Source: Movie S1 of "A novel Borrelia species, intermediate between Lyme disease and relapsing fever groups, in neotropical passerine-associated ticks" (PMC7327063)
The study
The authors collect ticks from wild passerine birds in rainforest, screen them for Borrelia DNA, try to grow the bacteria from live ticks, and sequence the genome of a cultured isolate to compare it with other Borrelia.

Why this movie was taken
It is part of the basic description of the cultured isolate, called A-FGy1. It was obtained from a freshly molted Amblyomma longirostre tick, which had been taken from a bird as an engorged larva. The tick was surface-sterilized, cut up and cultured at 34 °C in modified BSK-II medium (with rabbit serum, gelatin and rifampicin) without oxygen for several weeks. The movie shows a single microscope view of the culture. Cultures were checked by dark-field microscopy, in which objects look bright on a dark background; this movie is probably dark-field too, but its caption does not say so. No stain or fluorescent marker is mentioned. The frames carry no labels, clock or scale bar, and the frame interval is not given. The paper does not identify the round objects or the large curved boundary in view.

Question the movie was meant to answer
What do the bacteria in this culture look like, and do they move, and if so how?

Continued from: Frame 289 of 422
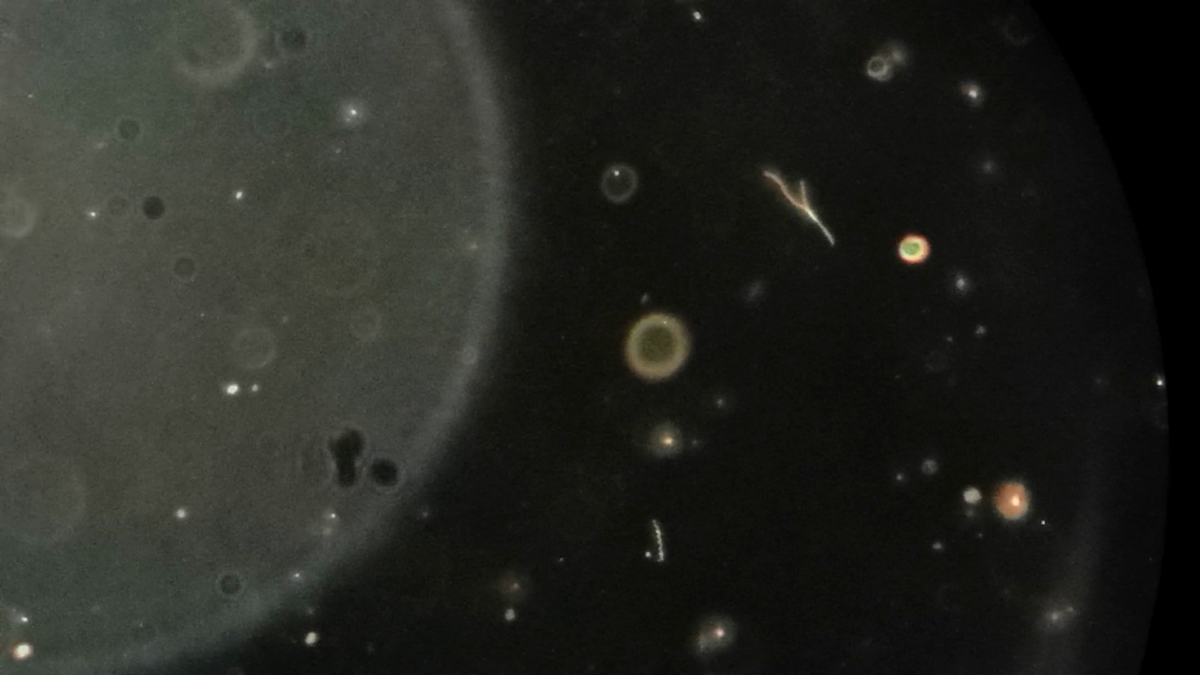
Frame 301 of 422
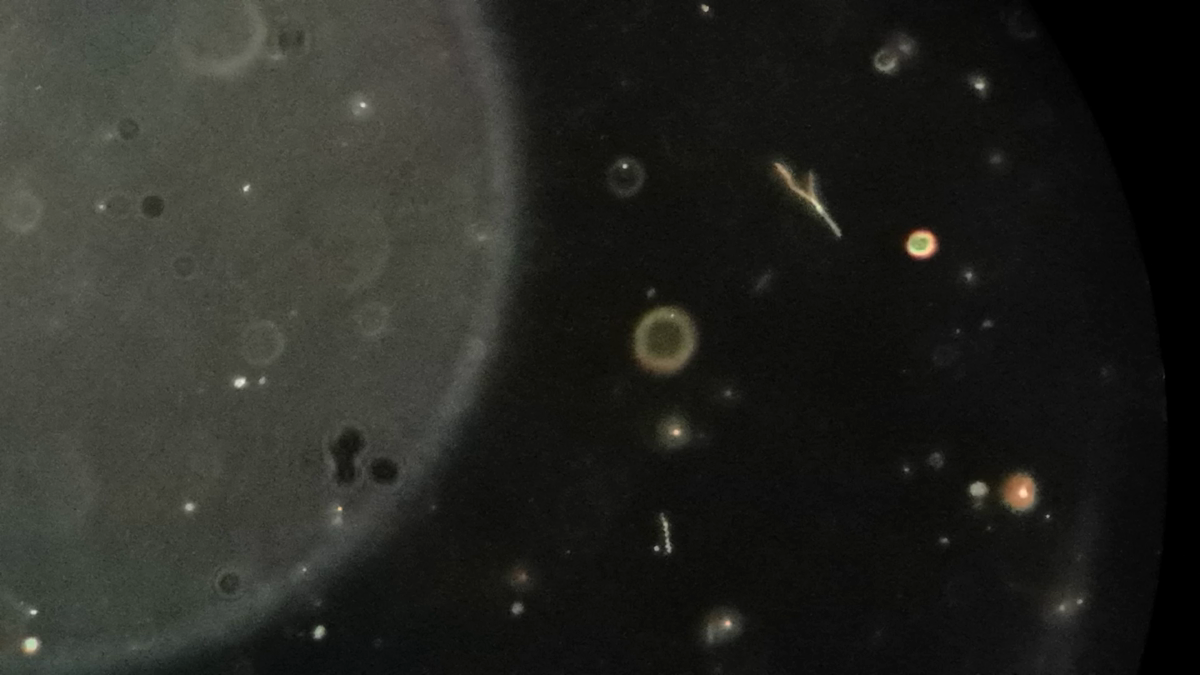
The wavy cell still shows no thrust of its own. Most of this shift is the preparation moving: granules stuck to the glass travel with the cell, the speck beside it, the large ring and the forked filament, while the dark spots stay fixed. Beneath it the slow drift past the stuck granules continues unchanged. The cell's length and nearly straight axis persist, without a run, reversal or clear flexing. Its beading looks crisper at the end, but so does everything else in that frame, so this is image quality and no sign of a wave travelling along the body.

The forked filament keeps its branch point and thin arm, with the short prong still standing out from the stem. Its longer prong ends up looking straighter and more ribbon-like, which favours a flake or fibre, though the difference is small and partly image sharpness.

The faint, short rod between the large ring and the bright, compact ring becomes more distinctly elongated. It is carried along by the moving preparation, and the movement left over is too small in this interval to test whether it travels independently. It could be a second, out-of-focus spirochete, but it shows no resolvable waves.

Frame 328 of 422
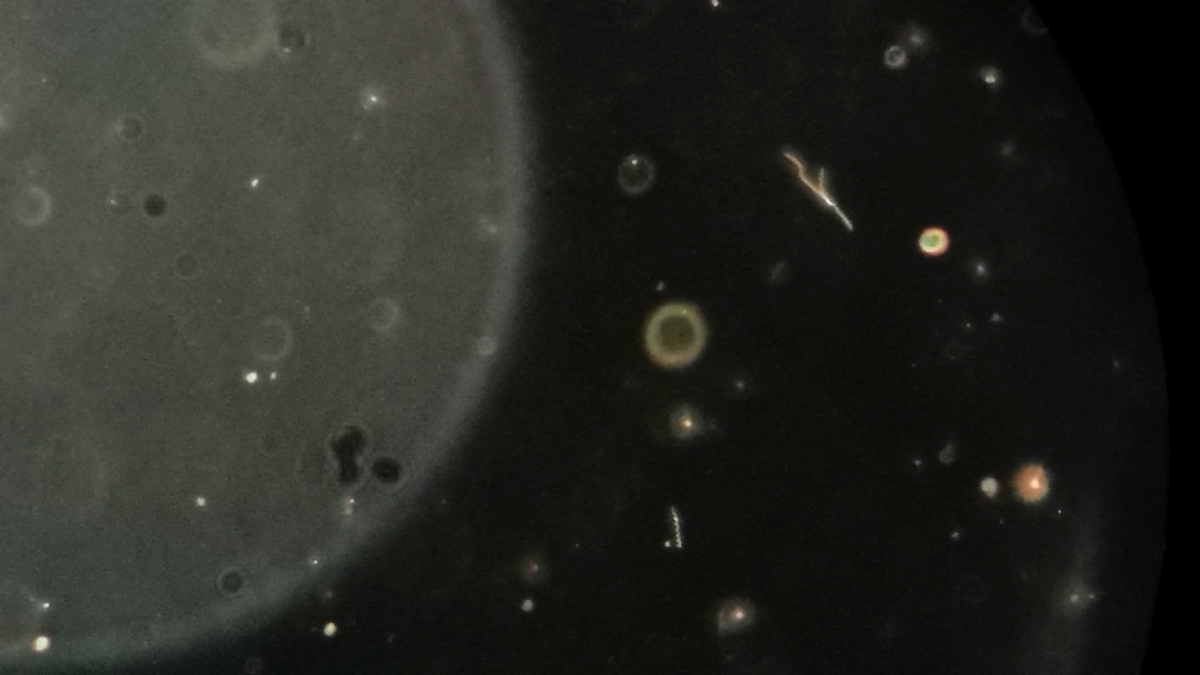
The wavy cell still generates no thrust. The preparation is moving again, and granules stuck to the glass lead the shift while the cell lags slightly behind them with the speck and the large ring, because the fluid still drifts the other way. The cell keeps its length and close undulations, and its crests do not move along the body. The periplasmic flagella are therefore probably still shaping it, but there is no run, reversal, clear flexing or travelling wave to show that they rotate.

The faint rod runs slightly ahead of the stuck granules, so it is again travelling against the fluid's drift, roughly along its own long axis. It looks shorter and less distinct by the end, which tilting or leaving focus could do. Its independent course makes a moving spirochete a fair possibility, although no waves are resolved and a counterflow at its depth could carry it.

The forked filament gradually changes: its longer prong goes from ribbon-like to thin and kinked, while the shorter prong and straight arm persist. A twisted flake or fibre rolling edge-on explains this most simply. Slow bending of tangled spirochetes remains possible, but the kinks are irregular and much broader than the small cell's waves.

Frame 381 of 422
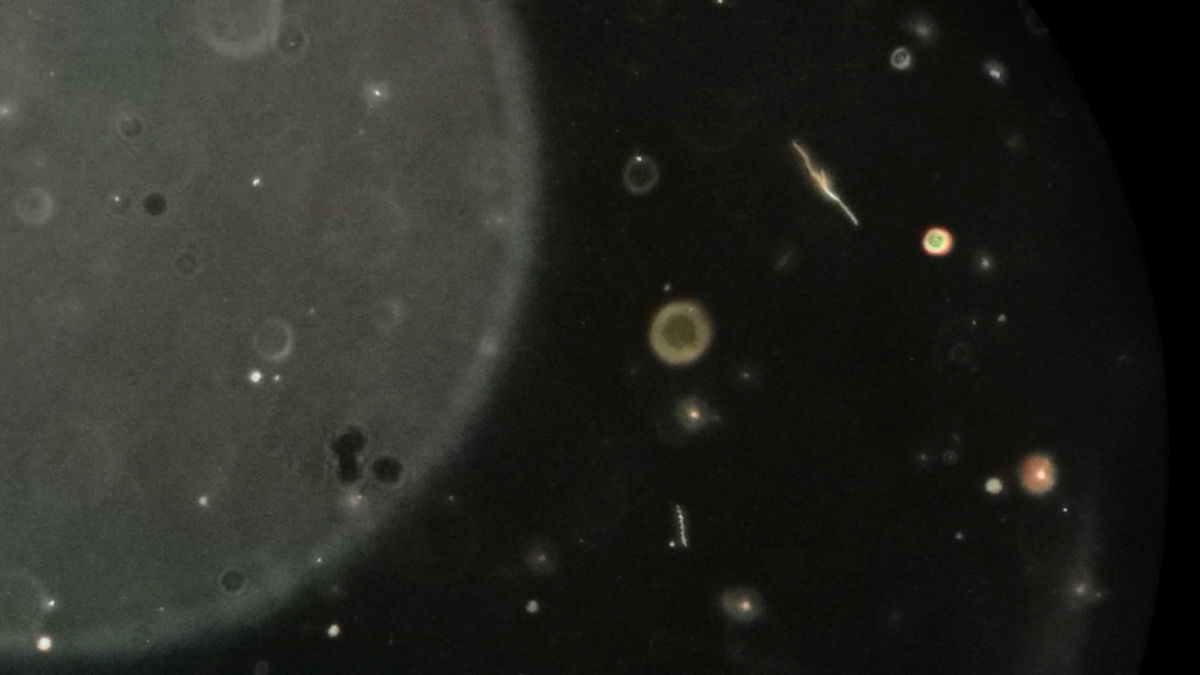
The wavy cell still generates no thrust, and two carried motions now separate clearly. While the preparation is moving, the cell, the large ring, the bright compact ring and the speck are taken along with the granules stuck to the glass. When it stops, the haloed granules stop too, but the cell and rings go on drifting in the fluid and so partly retrace their step. The cell's group is therefore floating, while the haloed granules just beyond the large ring and the cell are stuck. Attachment cannot explain the cell's lack of headway. Its length, near-straight axis and crest positions persist, with no run, flexing or travelling wave.

The faint rod becomes thinner and more distinct again and makes a little more ground against the flow, in contrast to the cell. Active movement or a counterflow could do this; no waves are resolved.

The forked filament's short prong folds steadily in towards the stem as its longer prong straightens. After its earlier passage to this side, a steady return over the stem fits continued one-way rolling better than directed swimming, though slow flexing remains possible.

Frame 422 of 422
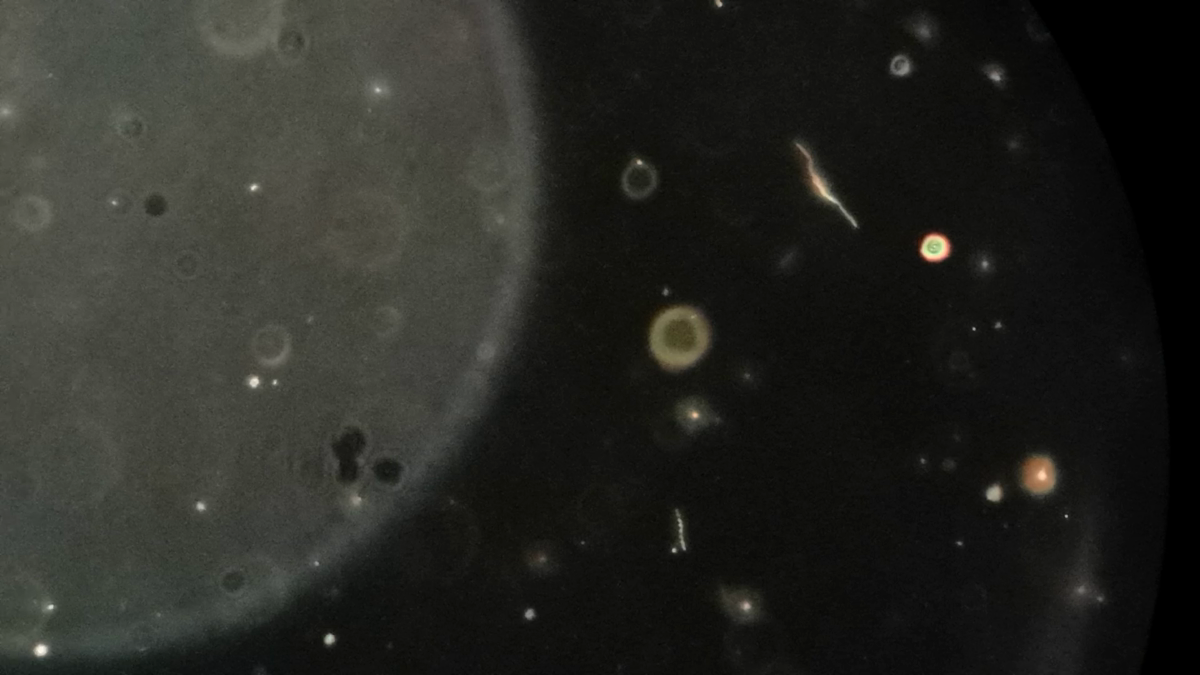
The wavy cell ends the movie as a carried passenger, with no thrust of its own. It is moved a few pixels, as are the large ring, the bright compact ring and several small bright particles. The haloed granules near the ring and the cell barely move, and neither do the dark spots, so the preparation is at rest and the cell and rings float in slow fluid. Unequal steps among the drifting particles fit flow that varies with depth.

The cell keeps its length, tilt and fine waves, so its helical or wavy architecture probably remains intact. Its crests stay fixed along the body, which favours idle motors or a dying cell over undulation that merely gives little thrust.

The faint rod, in contrast, again edges against the flow, roughly along its own long axis. It is the only candidate for active movement here, but it is out of focus, shows no waves, and could be carried by a counterflow at another depth.

The forked filament's short prong merges into a broader, smooth middle, again fitting passive rolling. These frames document spirochete form but do not prove swimming.

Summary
The culture contains one good candidate for A-FGy1: a slender, finely undulating cell among unidentified rings and granules. In well-studied *Borrelia*, flagella between the two membranes shape the body, and their motors drive waves that propel it.

Granules stuck to the glass separate two motions. The preparation itself moves around frames 186-195, 244-262 and 289-343; this produces the apparent reversal of the drift, and the curved boundary moves with it, so it is probably a blurred bubble or droplet edge. Beneath this, a slow fluid flow keeps one direction throughout. It carries the wavy cell about 1.2 body lengths, at a speed within the range of passive particles and about 30° off its own axis. The cell keeps its length and near-straight axis, its tilt wandering by about 10°.

A faint, out-of-focus short rod does the opposite: it moves about two-thirds of the wavy cell's length against the flow, roughly along its own axis.

The forked filament's short prong closes by frame 175, emerges on the other side of the stem and closes again near frame 400, which fits steady passive rolling.

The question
The movie answers this partly. The form is reasonably clear: the cell is thin, unbranched and regularly wavy, with about seven waves, as expected of a spirochete. Shape alone does not prove its identity, and one cell cannot represent the culture.

The clear cell shows no motility. It makes no run, reversal or flexing, and its crests keep their places along the body from frame to frame, so no propulsive wave is resolved. The frame interval is unknown and the crests are small, so very weak waves could be missed. The rod is a possible motile cell, but its shape is not resolved. The movie therefore neither demonstrates swimming nor shows that the isolate is immotile.

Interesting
1. The faint rod goes upstream steadily, without reversing, while nearly all tracked particles go downstream or stay put; one haloed granule near the curved boundary backs up briefly late on. The motion is fairly sure; its cause is not. A spirochete swimming or creeping along a surface would do this, as would a particle in a counterflow at another depth. Refocusing on it, with beads at several depths and killed cells, would decide.

2. The neighbouring speck lies beside the cell's middle in frame 1 but at one end by frame 422, while a bright granule crosses a thin ring from its rim (frame 1) to the opposite side (422), and the forked filament rolls. One sheared flow, faster with distance from the glass, could explain all three: it carries the speck faster than the cell and rolls the ring and filament. This is likely but not shown; a granule moving inside the ring remains possible. Focal stacks would test it.

3. The wavy form persists without a travelling wave. In *B. burgdorferi*, losing the periplasmic flagellar filaments makes cells rod-shaped and nonmotile [PMC6248999], so flagella are probably present here with motors that are not turning, through cooling, oxygen or cell death. This is a guess. High-speed dark-field imaging at 34 °C without oxygen, viability staining and electron cryotomography would test it.

